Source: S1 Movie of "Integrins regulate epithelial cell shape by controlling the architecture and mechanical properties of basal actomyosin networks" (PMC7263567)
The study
The authors make patches (clones) of follicle cells lacking the βPS integrin subunit (null allele mys XG43) among control cells in the single-layered epithelium around the fly egg chamber. They use live imaging, staining and laser ablation to ask what integrins do for actin networks on the basal side, which faces the extracellular matrix, and for cell shape.

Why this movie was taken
To look live at basal actin-rich structures in control and mys cells of one cultured stage 7 (S7) egg chamber, a stage when the epithelium rotates. Whip-like structures are actin protrusions previously described at tricellular junctions. Top panel: merge, with LifeActin-YFP (F-actin, ubiquitin promoter) in red, and Resille-GFP (cell membranes) and the GFP clone marker in green; control cells are GFP-positive, mys cells lack the clone marker and look dark inside. Bottom panel: LifeActin-YFP alone, in grey. According to the caption, white arrows point to control cells and yellow arrows to mys cells. Focus is on the basal surface. The methods give stacks every 30 s for up to 1 h for live imaging in general; no clock or scale bar is visible in the frames supplied.

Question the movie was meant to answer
How do the number and movement of basal actin-rich structures compare between control and mys cells during rotation?

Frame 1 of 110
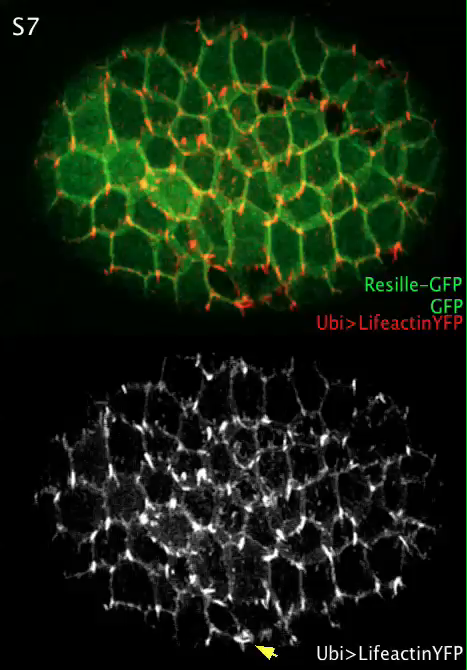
The follicle cells form a single-layered epithelium around the germline, and their basal surfaces, seen here, face the basement membrane. At this stage the cells are known to crawl together over that matrix, rotating the egg chamber about its long axis, with actin protrusions and contractile bundles working at the basal side. Integrins containing βPS normally couple the matrix to actin through adaptors such as talin. Removing βPS from some cells tests whether this link restrains or supports the basal actin structures, with control neighbours in the same tissue for comparison.

Control cells make up most of the view. Their GFP level varies, probably reflecting one or two copies of the clone marker. The mys cells, dark inside, lie in a small group near one edge and at the opposite margin, where the arrow marks a dense actin cluster. F-actin is concentrated in short rods, many at or near tricellular junctions and often lying across the long axis, as expected for whip-like structures. Cell interiors hold scattered puncta; the haze in the brightest control cells may be GFP bleed-through. The marked cluster hints at excess actin in mys cells, but curvature limits the comparison, and one frame cannot show rotation or whip movement.

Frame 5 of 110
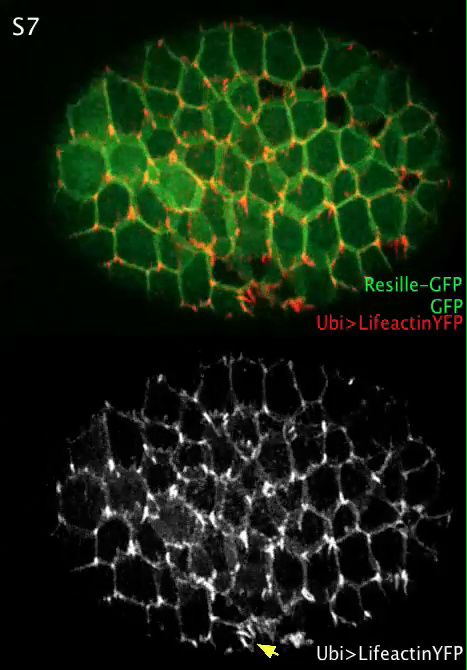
The epithelium is moving as a sheet across the long axis, as expected for egg chamber rotation. Control and mys cells shift together by roughly a quarter of a cell width, away from the arrowed margin. The mys cells keep their places among their neighbours, so they are carried along without visibly lagging; this does not show that they generate traction themselves.

Rotation brings more of the marginal mys patch into view, resolving the dense actin seen earlier into a fan of several rods beside a second cluster. The rods change angle and spacing between frames, so they are mobile and not a fixed bundle. Control cells mostly keep one or a few rods near each tricellular junction, and these also tilt and change length. This strengthens the hint of extra whip-like structures in mys cells, perhaps because actin is less restrained without matrix anchorage. The loss of rods and puncta in central control cells may be partly a slight focal shift, since their outlines become more continuous.

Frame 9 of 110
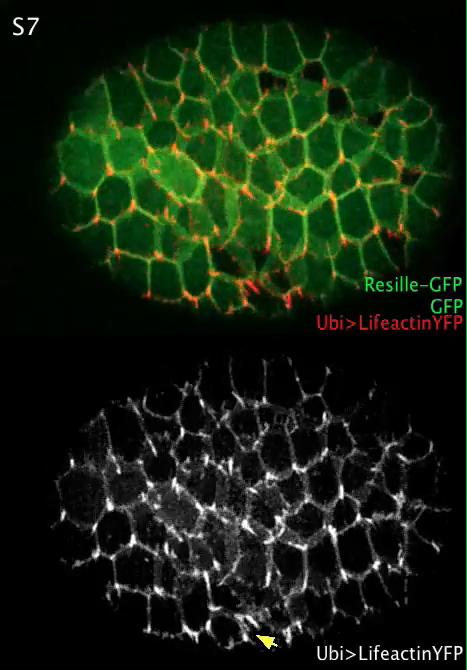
The epithelium keeps rotating as a coherent sheet: control and mys cells advance about another quarter of a cell width in the same direction and keep their neighbours. The upper mys cells still do not lag, so cell-cell adhesion is probably enough to carry small groups lacking βPS along.

In the arrowed mys patch, the fan of rods first spreads, then thins to a few thicker rods, while the dense cluster beside it opens into separate rods. The whips probably splay, merge or disassemble within a few frames, though curvature at this margin could hide some. Rotation also exposes a dark, probably mys, cell at another margin with several parallel rods along its border, so crowding is not unique to the arrowed patch. The small upper mys cells show no comparable fan, so the effect is uneven or depends on which basal region is in focus. Control junctions mostly keep single rods that tilt and lengthen or shorten, many roughly parallel to the migration direction.

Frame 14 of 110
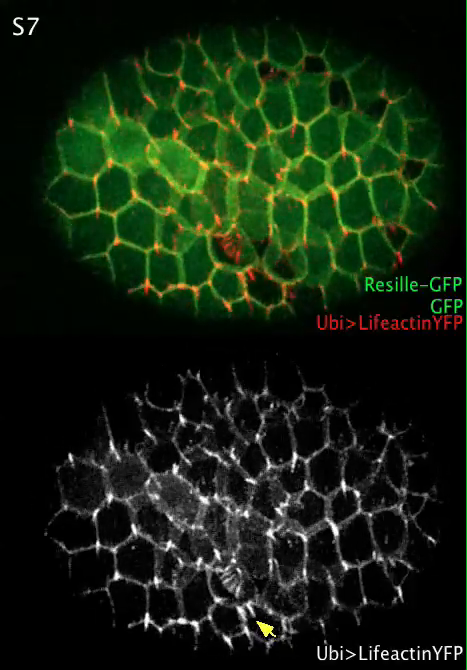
A mys cell in the arrowed patch builds a dense fan of actin rods across its basal surface. At first it holds only scattered puncta and short, irregular pieces. Rods gather on one side, and one frame later they form an evenly spaced, side-by-side array. This suggests that many whip-like structures assemble or align together, perhaps because actin is less confined to junctional sites without βPS anchorage. Rotation into a flatter, better-focused region could exaggerate this, but adjacent control cells show no comparable array, keeping mainly one or a few rods at their junctions. Next to this cell, the arrowed rods persist as a few short, parallel structures at a mys-control border, and the mys cell at the far margin also keeps thick rods along its edge. The small upper mys cells still lack a fan, so the response remains uneven.

Control and mys cells advance together by roughly another quarter of a cell width, so the new array brings no obvious change in local movement.

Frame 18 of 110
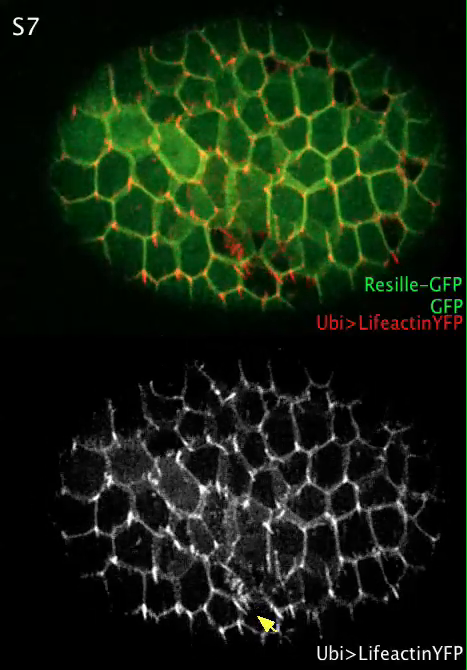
The fan in the mys cell loosens without dissolving. Its evenly spaced rods first stretch along one side of the cell, then shorten and crowd together, with a few still lying parallel. By the end they form a looser cluster reaching the border where the arrowed rods lie. Those border rods also reorient, from upright to nearly flat and then to a few slanted parallel pieces. The rods are probably polymerising, pivoting and disassembling within a few frames, so the even spacing was a passing arrangement. Actin stays concentrated in this cell throughout, which suggests that loss of βPS favours more rods without locking them in place.

Control cells are not strictly limited to single rods: one central cell briefly forms a small comb at a junction, which disperses within a frame or two. The difference therefore looks like one of number and persistence, not of kind. Advance is uneven along the chamber, nearly two-fifths of a cell width at the end away from the far-margin mys cell and about a tenth beside it. Control cells there slow as well, so the whole chamber probably swings slightly while it rotates.

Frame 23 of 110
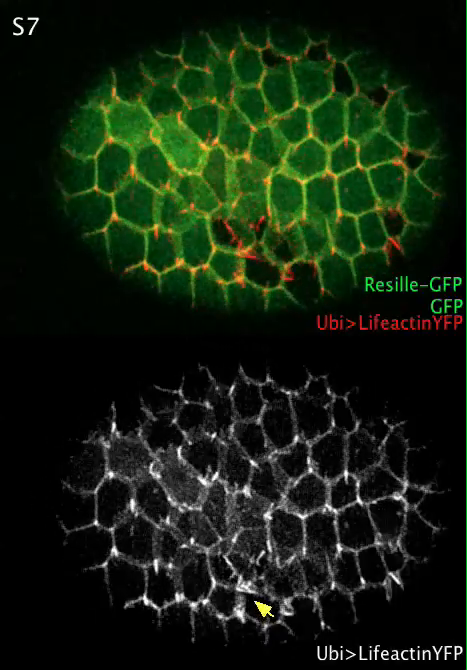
The mys cell beside the arrow remodels its rods again. The loose cluster first regains a side-by-side array. Over the last two frames the array thins sharply, leaving long rods near the cell's edges and a dense knot, with a nearly flat rod at the arrowed border. Actin is thus redistributed from across the basal surface toward the cell edges, probably by rods sliding or pivoting together while others disassemble; a small focal change could hide thinner ones.

The neighbouring dark cells behave similarly: a comb of short rods along one edge gathers into a compact, hooked cluster, and the mys cell at the far margin ends with thick rods splayed in a V. Control junctions still hold mainly one or a few short rods that tilt. Recurrent arrays support more numerous, mobile whips without βPS, while mys and control cells again advance together by about a fifth of a cell width, now evenly along the chamber.

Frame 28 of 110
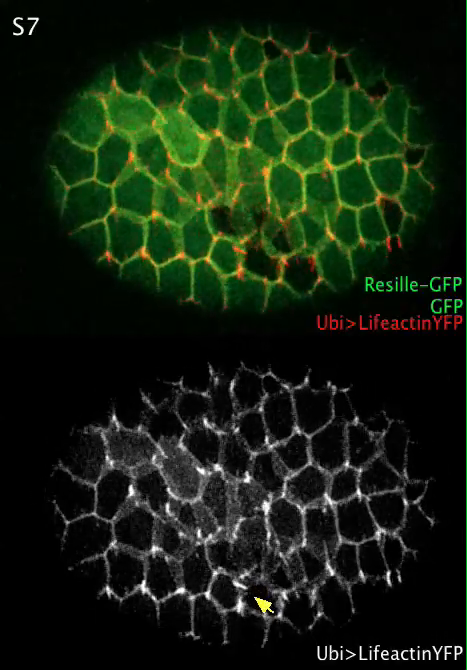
The mys cell above the arrow loses most of the rods it had been remodelling. Its long rods first splay from the dense knot at the arrowed border, then fade within two or three frames, leaving its interior empty. The knot thins too, and only a few short, slanted rods remain at the border. In the narrow mys wedge beside this cell, one long rod swings upright, holds for about two frames and fades. The whips are probably disassembling faster than they form, so actin accumulation in these cells comes in bouts. Rods remain at central control junctions, which argues against a general focal shift, though rotation may be carrying this curved basal surface out of the focal plane.

Dense actin also stands along the arrowed cell's border with its control neighbour for several frames before shrinking; which cell owns it is unclear. Other dark cells keep their rods: the one nearest the arrow forms a comb of short parallel pieces along its edge, and the V in the mys cell at the far margin becomes two parallel upright rods. Mys and control cells still advance together by roughly a quarter of a cell width, so this decline does not visibly slow rotation.

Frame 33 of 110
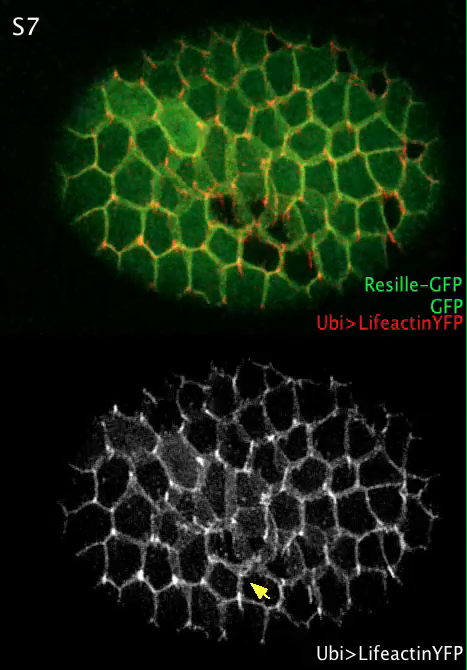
The bout of whip assembly at the arrowed border winds down. The slanted rods there condense into a bright knot within one frame, break into small spots over the next two, and end as a diffuse actin haze. The mys cell below the arrow keeps an almost rod-free interior, so its actin is probably disassembling, although rotation could be moving the focal plane deeper into it.

The neighbouring mys cell instead develops several upright rods along its edge, and the pair in the mys cell at the far margin gives way to a slanted rod hugging the border. Bouts are therefore not synchronised between mutant cells. A flat row of rods also forms briefly at the upper border of the mys patch and disperses, but it could belong to cells of either genotype. Among control cells, a long upright rod collapses into a knot, confirming that their whips are mobile too. All cells advance together by about a quarter of a cell width, slightly less beside the far-margin mys cell.

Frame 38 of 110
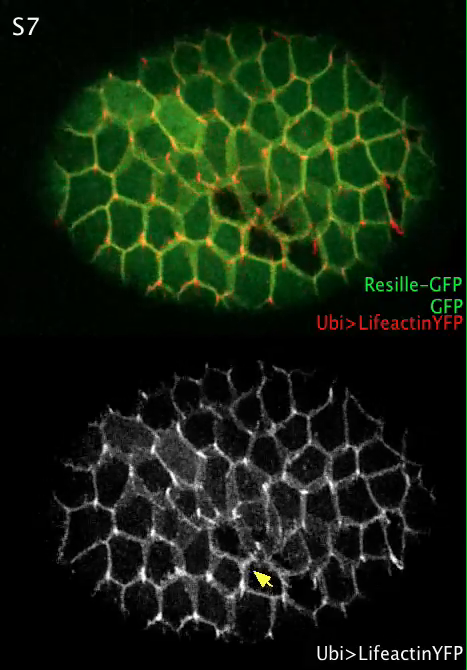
The mys patch enters a quieter phase, with fewer whips across its basal surfaces, though rod assembly does not stop. In the mys cell up and left of the arrow, upright rods collect along the upper border within about two frames; the border then thins to a few short tilted pieces and the interior stays dark. At the arrowed border, the haze gives rise to small upright pieces that fade and partly re-form, so this site is probably still nucleating short-lived rods. Cell outlines become more continuous in both genotypes, so a slightly deeper focal plane could account for part of the decline.

Rods persist elsewhere: the mys cell right of the arrow keeps upright rods near one corner, shorter by the end, and the far-margin mys cell keeps thick rods at both ends. Control junctions mostly retain single, tilting rods. The chamber swings again, this time the other way: the end with the far-margin mys cell advances about a third of a cell width while the opposite end, all control cells, hardly moves. Loss of βPS therefore does not set which end leads. The small upper mys cells pass largely out of view around the curve.

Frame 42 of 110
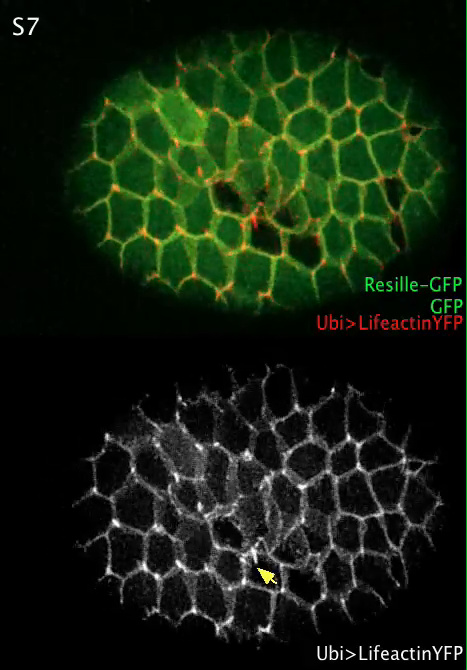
The quiet phase ends at the arrowed site, where a new bout of whip assembly begins at the corner of a mys cell. The upper border first holds only haze and a small spot. A thin rod then extends into the cell, actin next gathers into a bright cluster with several short projections, and by the end this has resolved into a few thick, slanted rods. Renewed growth at the same corner supports a site that stays primed for actin nucleation between bouts, probably because lost matrix coupling leaves protrusion less restrained. The cell's interior stays dark and nearby outlines stay sharp, so a focal shift alone is unlikely.

Elsewhere the mys cells decline: rods shorten in the cell beside this one, and the far-margin cell loses most of its thick rods, so bouts remain unsynchronised. Between central control cells, a rod lengthens and then breaks up within two frames, so its dynamics are similar. Rotation continues by about a sixth of a cell width, exposing another dark, probably mys, cell.

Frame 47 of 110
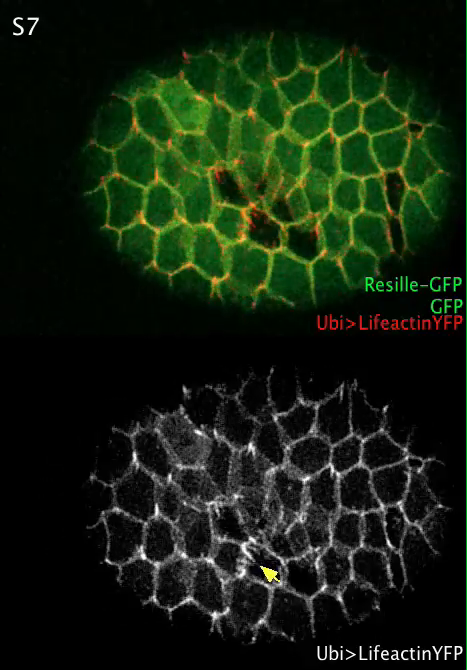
The bout at the arrowed corner grows from a few rods into a larger whip array. Two slanted rods first converge into a thick wedge and then separate again, while short pieces appear down the adjoining border. These become a comb of roughly parallel rods, and by the end longer rods slant into the mys cell from the corner. The corner rods clearly lie over the mys cell, but much of the comb overlies GFP-positive membrane shared with the control neighbour. Either the mys cell's whips have spread beyond the tricellular junction, or the control cell builds some of them where it touches a cell without βPS.

The mys cell up and left also builds rods along its upper border, so the two bouts overlap here, although the mys cell on the other side keeps a nearly empty interior. Control cells can make long rods too: one lengthens along a central border and is largely gone a frame or two later, but no comparable comb forms between control cells. Advance is uneven again, about a third of a cell width at the end away from the far-margin mys cells and little beside them, with control neighbours there equally slow; mys cells are not lagging.

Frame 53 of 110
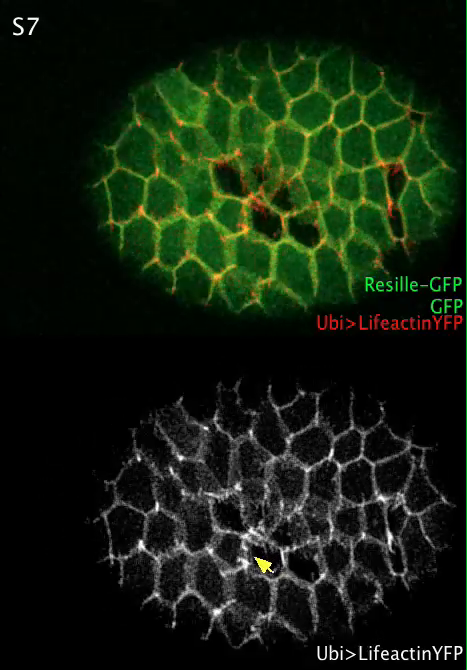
The whip array at the arrowed mys corner contracts back to that corner, and the comb over its border with the control neighbour goes too, so this spread was brief. The long slanted rods and the comb persist for about two frames. They then collapse into a short wedge and a hooked bright border, and by the end a new tangle of crossing rods appears at the corner. The repeated regrowth again fits a primed nucleation site, with rods turning over rapidly around it.

The mys cell up and left shifts actin from hanging rods to a flat row along its upper border, leaving its interior nearly empty. The mys cells at the far margin start another bout: one long rod along their edge gives way to several splayed pieces. Rods also become scarcer at central control junctions and some borders look broader, so a slightly deeper focal plane may contribute to the decline. All cells advance together by about a fifth of a cell width.

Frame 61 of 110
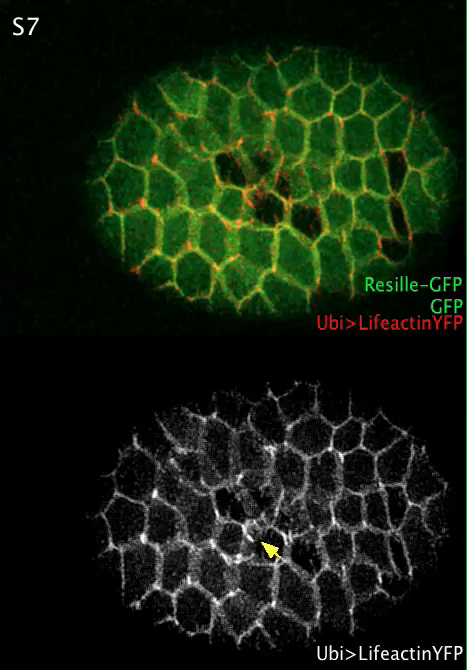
The bout at the arrowed mys corner peaks and then collapses, another turn of the assembly-disassembly cycle. The tangle condenses into thick, nearly flat rods, then rods extend down the border with the control neighbour until they line much of it, again without showing which cell owns them. Over the last few frames they shrink to a few short pieces and spots, probably as disassembly outpaces polymerisation. Just above, upright rods in the mys patch give way to clumps and a curled, hook-like structure, then fade to haze. The curl suggests flexible actin with one end free to swing, as expected for whips poorly tethered to the matrix.

The far-margin mys cells lose most of their thick rods, while rotation exposes another dark, probably mys, cell carrying rods along its edge. Control junctions mostly keep short, single rods. The final image is grainier, so thin rods could be missed. Both genotypes advance by about a fifth to a quarter of a cell width, but over eight frames: rotation now runs at about 0.03 cell width per frame, roughly half its opening pace. Mys and control cells slow together, so the slowing belongs to the chamber and cannot be put down to the whip bouts.

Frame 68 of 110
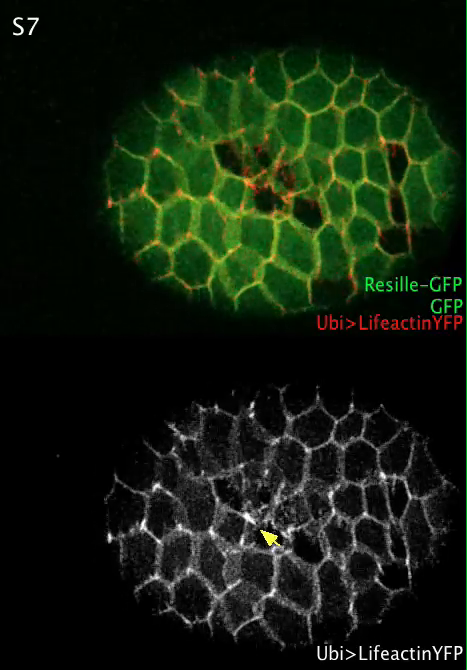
The mys cell at the arrow starts another bout of whip assembly from the same corner, so the collapse just before was only a pause. Its few short pieces become a comb of stubby upright rods within about a frame, condense into a bright knot that lasts two or three frames, then open into thick, nearly flat rods that tilt and shorten. Recurrence here again fits a primed nucleation site, with rods probably bundling and then splaying as they turn over.

The mys cell beside it does the opposite: thin rods hanging from its upper border disappear and leave the interior empty, while actin puncta scatter over the mutant region just above, perhaps fragments of disassembled whips. Control borders are continuous, with only small actin accumulations at some junctions; a slightly deeper focus may contribute. Both genotypes advance together by about a quarter of a cell width, and another dark, probably mys, cell emerges at the trailing margin with a rod along its edge.

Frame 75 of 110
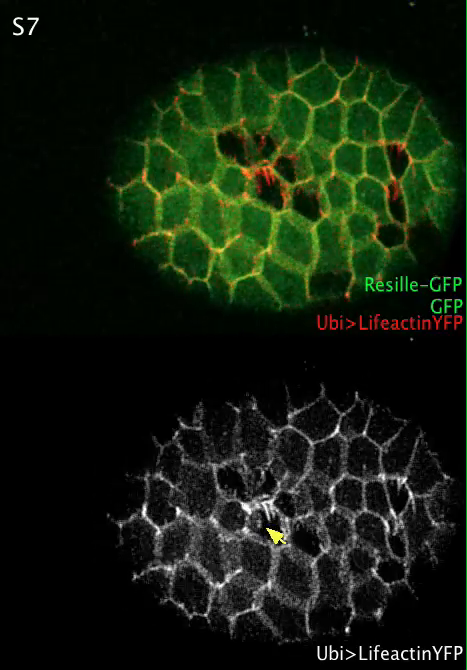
The mys cell at the arrow raises its actin bout to a new peak, turning a corner cluster into an array across its upper border. The thick, flat rods hold for about two frames, loosen, and are then replaced by several thick upright rods that lengthen into the cell as a parallel comb. Growth from one border into the interior suggests polymerisation from rooted ends, though pivoting of the flat rods could contribute.

The puncta over the mutant region just above thicken briefly and then clear, leaving dark interiors. They may be disassembled whips, or that basal surface may have left focus. Thin rods now also hang inside the neighbouring mys cell and the far-margin pair, so bouts here overlap, while control cells show no comparable array.

Advance is uneven: about a third of a cell width on the side away from the far-margin mys cells, and little near them. Control neighbours there slow too, so mys cells do not lag; a slight turn of the whole chamber could explain it.

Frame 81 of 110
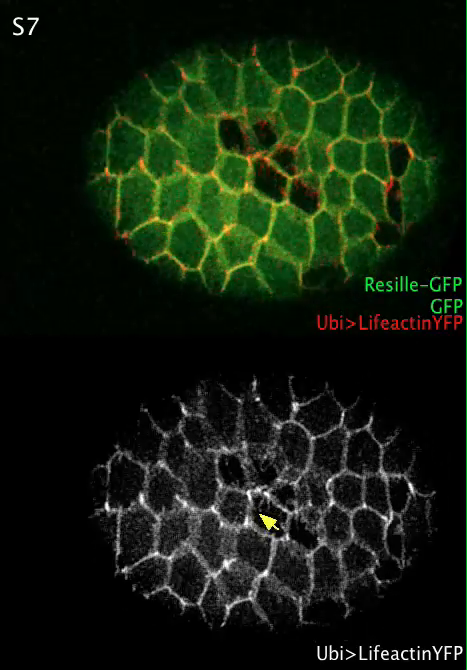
The mys cell at the arrow runs down its whip bout after one last reshuffle. Its thick comb first shortens and tilts, then reopens as two slanted rods and next as thin, nearly upright parallel rods reaching into the cell. These are mostly gone one frame later, leaving short stubs at the upper border. The rods kept their bases near that border while their free ends changed angle, which favours whips pivoting from rooted ends before fast disassembly. Neighbouring outlines stay sharp, so a general focal shift is unlikely.

In the mys cell just above, a thin rod forms, persists for a few frames and fades, so its cleared interior was only another pause. The far-margin mys cells still carry rods, while control cells show mainly short junctional accumulations.

Advance remains uneven, about a quarter to a third of a cell width at the end opposite those cells and almost none beside them. More tissue comes into focus at that opposite end as the other margin recedes, supporting a turn or tilt of the chamber, not lagging mutant cells.

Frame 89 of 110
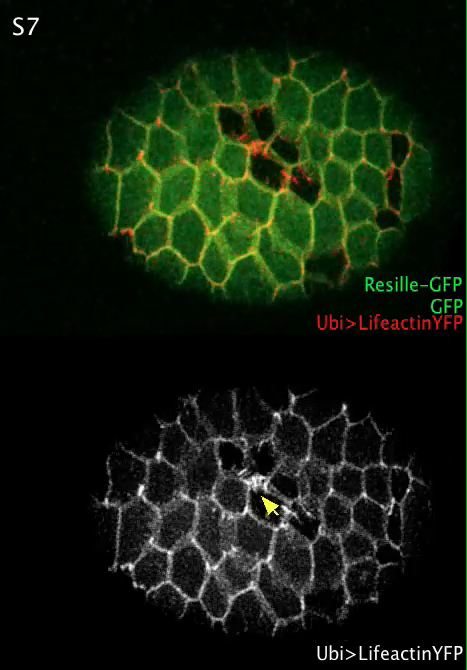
The mys patch enters a new round of whip assembly, now in two adjoining cells at once. At the arrowed corner, the short stubs grow within a few frames into upright rods, which thicken into a dense comb and end as a bright stack of flatter, slanted pieces. The same primed border has thus restarted almost immediately. In the neighbouring mys cell, a nearly empty interior gains a splayed fan along the shared border; it becomes a parallel array, then shrinks to a few flattened pieces. Because both cells lack βPS, these arrays need no control neighbour across that border.

The far-margin mys cells extend long paired rods and lose most of them within a few frames, while rods hanging in an upper mys cell briefly appear and clear. Control cells form only small, brief combs at a few junctions, consistent with a difference mainly in number.

The far-margin mys cells now advance by about a quarter of a cell width, close to central control cells, and the opposite end, all control cells, moves least. Their earlier slowing was therefore not a lasting lag; the chamber has swung back.

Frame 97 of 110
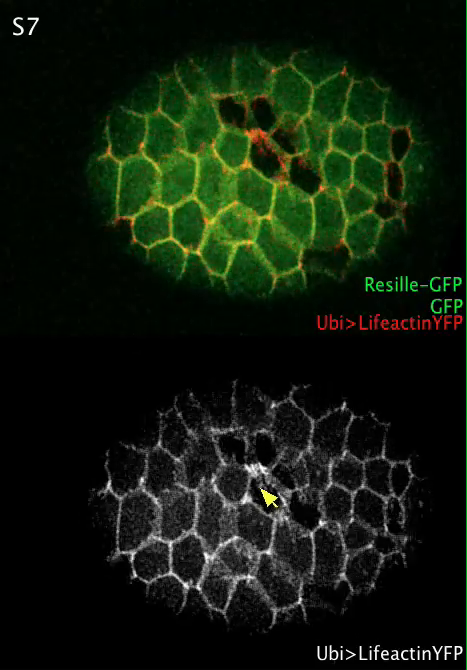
The mys cell at the arrow keeps its corner packed with whips, while the bout next door ends. At the corner, rods condense into a knot, reopen as upright rods and finish as a tight comb of parallel, slanted ones, so the site rearranges without a pause. Rods hang into the neighbouring mys cell for a few frames, then clear and leave it nearly empty. Actin at their shared border gathers into a broad knot, then a long rod, and finally a ragged band along the arrowed cell's upper side. This probably reflects local disassembly and regrowth; transfer between cells is unlikely.

Thin rods also hang briefly in an upper mys cell and line one edge of the dark cell at the trailing margin, both fading within a few frames. Such short bouts suggest that loss of βPS raises the frequency of whip assembly in each cell. Control junctions keep mostly small accumulations, though the later images are somewhat dimmer and could hide thin rods.

All cells advance together by about a fifth to a quarter of a cell width, with no obvious mys lag.

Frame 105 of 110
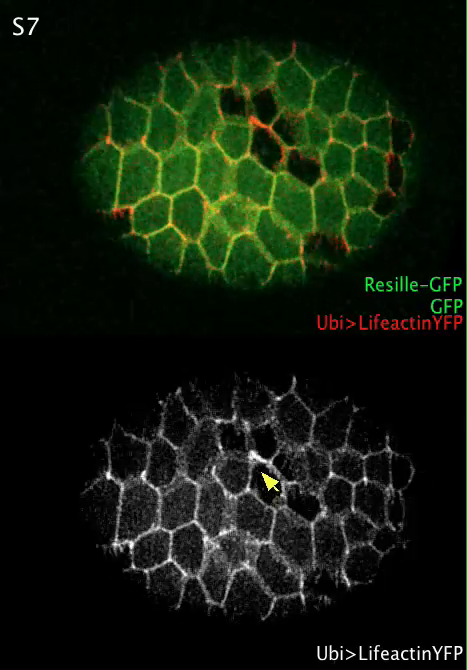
The mys cell at the arrow consolidates its whips: the tight comb at its corner flattens within about two frames, shrinks briefly, and becomes a thick, slanted bar along the upper border, ending in a hooked knot. Its interior clears of the ragged actin seen earlier. Rods have probably swung down and bundled against the border while others disassembled, so actin stays at the primed site even when few whips project inward.

The neighbouring mys cell briefly regains short rods along its upper border, then keeps a mostly empty interior. Bouts begin elsewhere: the dark, probably mys, cell at the trailing margin gains several upright rods, and another dark margin cell shows a short comb along its edge. Both support frequent but unsynchronised assembly without βPS, although rotation into focus could add to their apparent growth. Control cells keep mainly junctional accumulations; one beside the arrow brightens along a border for a few frames, then fades, without forming an array.

All cells advance together by about a fifth to a third of a cell width, with the arrowed mys cell not lagging.

